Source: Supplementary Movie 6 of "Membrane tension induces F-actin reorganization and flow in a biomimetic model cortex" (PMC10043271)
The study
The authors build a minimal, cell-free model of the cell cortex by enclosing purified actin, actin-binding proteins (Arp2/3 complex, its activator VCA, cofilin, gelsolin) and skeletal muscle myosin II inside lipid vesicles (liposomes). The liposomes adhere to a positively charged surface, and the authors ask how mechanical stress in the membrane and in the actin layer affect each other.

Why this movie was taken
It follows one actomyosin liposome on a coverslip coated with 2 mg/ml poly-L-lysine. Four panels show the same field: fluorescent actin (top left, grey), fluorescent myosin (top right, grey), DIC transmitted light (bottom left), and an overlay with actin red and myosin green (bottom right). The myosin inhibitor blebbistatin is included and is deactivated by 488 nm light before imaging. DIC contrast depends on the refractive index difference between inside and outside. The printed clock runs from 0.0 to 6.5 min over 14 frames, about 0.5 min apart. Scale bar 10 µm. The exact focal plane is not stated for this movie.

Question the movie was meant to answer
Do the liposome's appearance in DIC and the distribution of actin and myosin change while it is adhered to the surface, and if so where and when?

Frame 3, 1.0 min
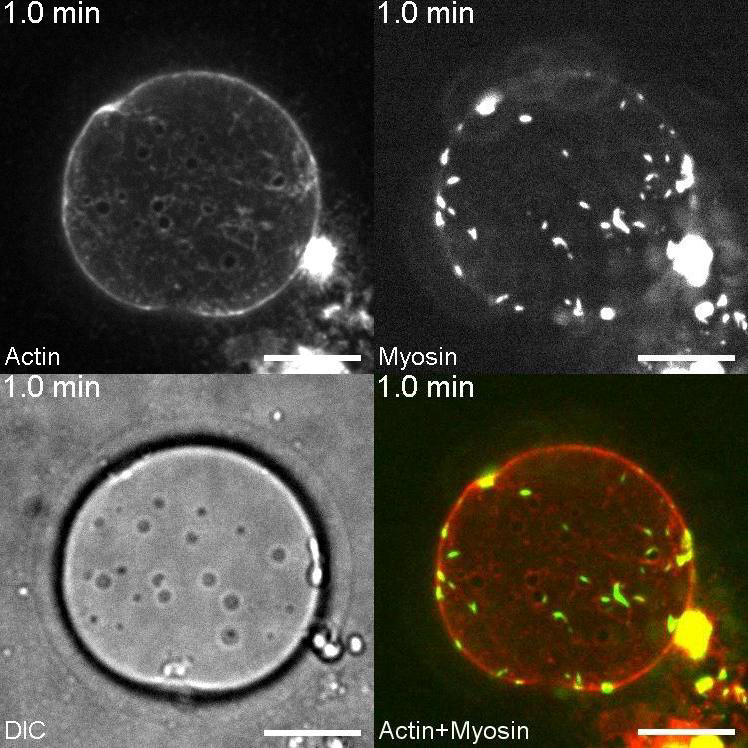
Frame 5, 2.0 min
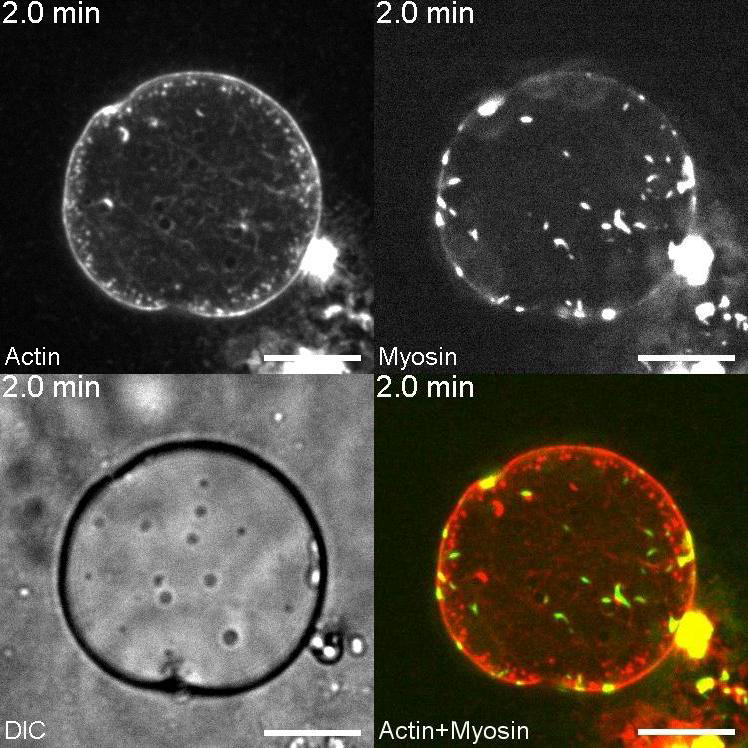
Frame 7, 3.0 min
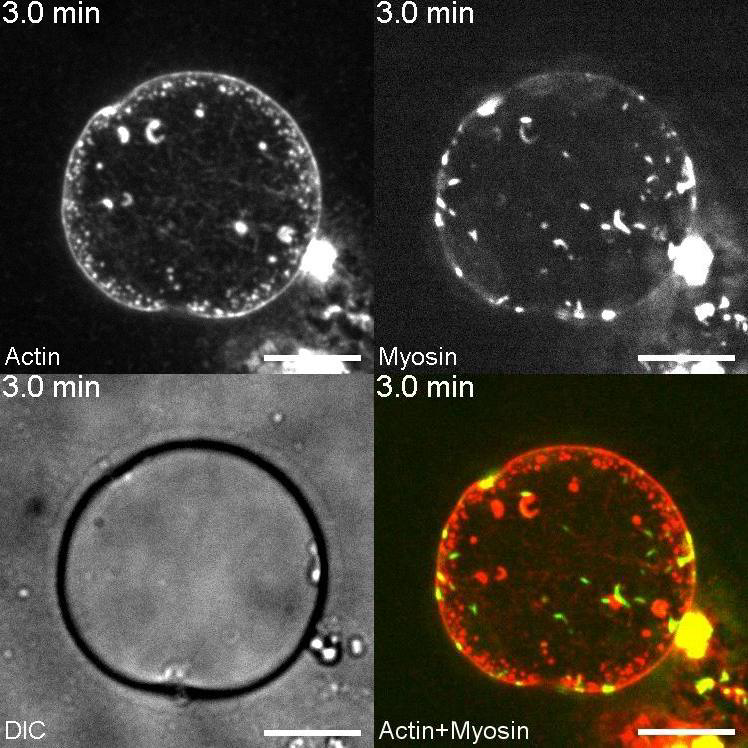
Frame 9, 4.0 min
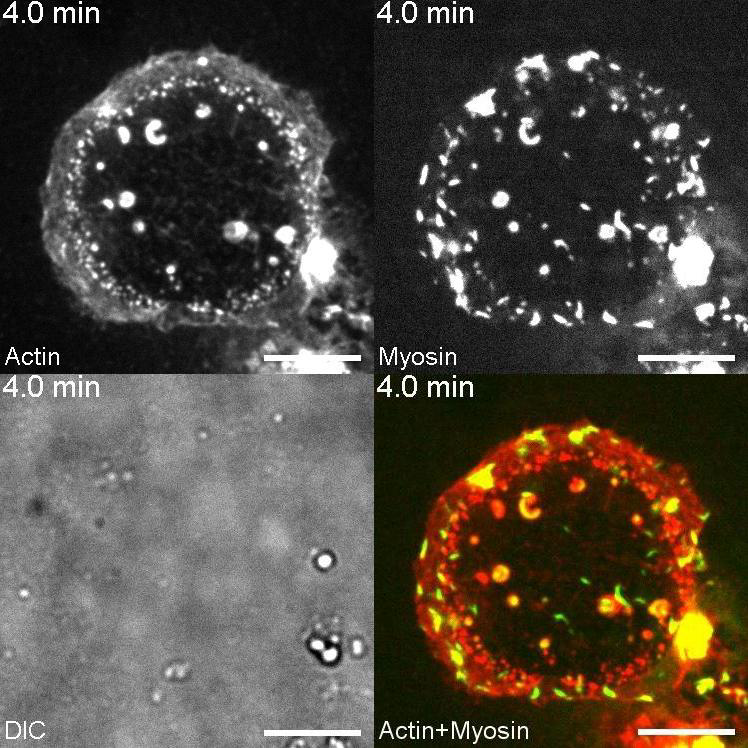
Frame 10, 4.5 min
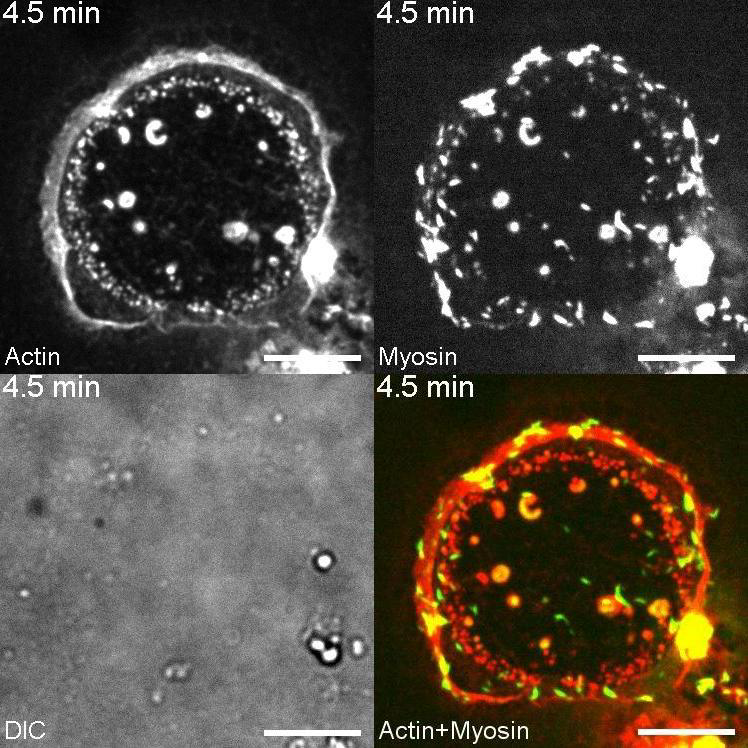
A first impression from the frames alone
Myosin surges into existing actin patches just before the DIC edge is lost. Seen: patches are bright in actin by 3.0 min with little or no myosin. By 3.5 min nearly all are bright in myosin although the DIC edge is intact. One equally bright crescent stays empty, which argues against bleed-through. The order is actin, then myosin, then loss of contents. Inference: either dense patches recruit motors, or small-solute leakage changes the buffer and promotes myosin assembly, making the surge an early sign of permeabilisation.

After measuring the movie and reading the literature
Myosin mostly enters actin clusters still growing
In one adhered artificial cell, in the last half minute before it burst, myosin suddenly loaded into 7 of 8 actin clumps that were still growing and 1 of 4 that had nearly stopped; why it did so was not tested.

An actin-and-myosin vesicle stuck to a charged surface grows bright actin clusters where its lower membrane had blistered. The first reader saw myosin surge into existing clusters just before the vesicle lost contrast.

What could not be tested comes first: no dye, salt, ATP or blebbistatin control exists, and the only leak readout, DIC, shows no leak when myosin surges (contrast 0.71 to 0.75, then 0.01 half a minute later). The cause is therefore open.

The surge itself is real in this one vesicle. Myosin-positive area rises from 1366 to 2307 pixels between 3.0 and 3.5 min. Eight of eight older myosin puncta do not brighten, so it is not focus, and bright actin crescents without myosin rule out bleed-through.

The description needs narrowing. In most newly positive pixels actin and myosin arrive in the same 30 s: 42% had bright actin at 3.0 min and 91% at 3.5 min. Eight of 12 clusters fill: 7 of 8 growers and 1 of 4 non-growers (p=0.07). Gain correlates with concurrent actin growth (rho 0.76, partly contaminated by myosin light) and inversely with earlier actin (rho -0.64, p=0.024), less clearly with growth in the previous interval (rho 0.53, p=0.075), and not with brightness. It is a preference, not a rule: actin laid down at frames 5-6 is 38-60% positive, and peripheral spots do not follow age cleanly.

Movie 5 shows the same preference. Three of three clusters whose actin jumped at rupture loaded myosin, and 0 of 8 others did; but actin appearing afterwards did not load either, and the loading shares a frame with rupture. A clear surge before DIC loss was seen in 1 of 4 vesicles. In Movie 9 myosin rises as DIC starts to fall.

My leading reading, at about 40%, is a small early leak that lets myosin assemble or bind, with capture by growing meshes. The buffers fit, as the outside lists no KCl. Trapping in growing meshes and exclusion from finished ones, without any leak, is close behind; exclusion from dense or branched actin is published for cells.

Supplementary Fig. 7A prints this vesicle with its myosin-filled clusters, without comment, and the paper reports myosin motion at permeabilisation and proposes ATP entry at blisters. What is left as new is the growth preference, resting on two vesicles. It is a lead for leakage dyes and faster imaging.

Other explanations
1. Dense actin recruits motors after a delay (~10%). For: actin first in some clusters. Against: old bright crescent (204,110) stays at myosin ~41 through f14 with actin 177-204; gain does not follow actin level (rho 0.29).
2. Co-assembly or steric exclusion without a leak (~30%): myosin trapped in a growing mesh, kept out of a finished one. For: growth association in two movies; exclusion of myosin from dense or branched cortex is published. Against: clusters growing at f4-f6 took up almost none then (myosin ~40-45), so something else changed at f7-f8.
3. Blebbistatin inactivation accumulating over exposures (~10%). For: time-dependent. Against: Movie 5 after a similar number of frames shows only small rises at f7 (50->73, 48->57). Not directly tested.
4. Focus, bleed-through into myosin, drift (<5%): rejected.
5. Myosin descending from the upper membrane (~5%). For: blurred myosin discs in Movie 8 may be out of plane. Against: here myosin fills outlines of basal clusters.

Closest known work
PMC10043271 (source, opened) is nearest: prints these myosin-filled clusters (Supp. Fig. 7A) and reports that permeabilisation activates myosin motion before rupture. Left as new: the measured preference of loading for clusters that are growing, and its timing in this liposome one frame before DIC loss.
PMC8586027 (opened, passages): in cells myosin minifilaments are kept out of dense cortex and branching limits penetration. Same: actin-rich structure without myosin. Differs: living cells, no growth or timing rule.
PMC9669029 (opened, passages): Arp2/3 networks confine myosin thick filaments. Differs: open bilayer, motion rather than recruitment.
PMC12139798 (opened, four words searched, no match): actomyosin liposomes, shape remodelling.
PMC11236970 (not opened, abstract only): branched versus linear actin in vesicles with light-activated myosin.
PMC8156316 (not opened, abstract only): wounded cells, actin gathers while myosin leaves.

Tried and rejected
Focus change (8 of 8 puncta do not brighten). Actin-to-myosin bleed. Drift, repeated frames. Actin brightness as predictor (rho 0.29). DIC dip before the surge: none. Surge before DIC loss in Movie 5: only small rises. Strict age rule: rejected, since f5-f6 actin is 38-60% positive and peripheral spots are not monotonic. Movie 8 discs: cannot be separated from out-of-plane myosin. Movie 9: composite with few clusters, growth rule not testable. Seven literature searches returned no report of the growth preference.

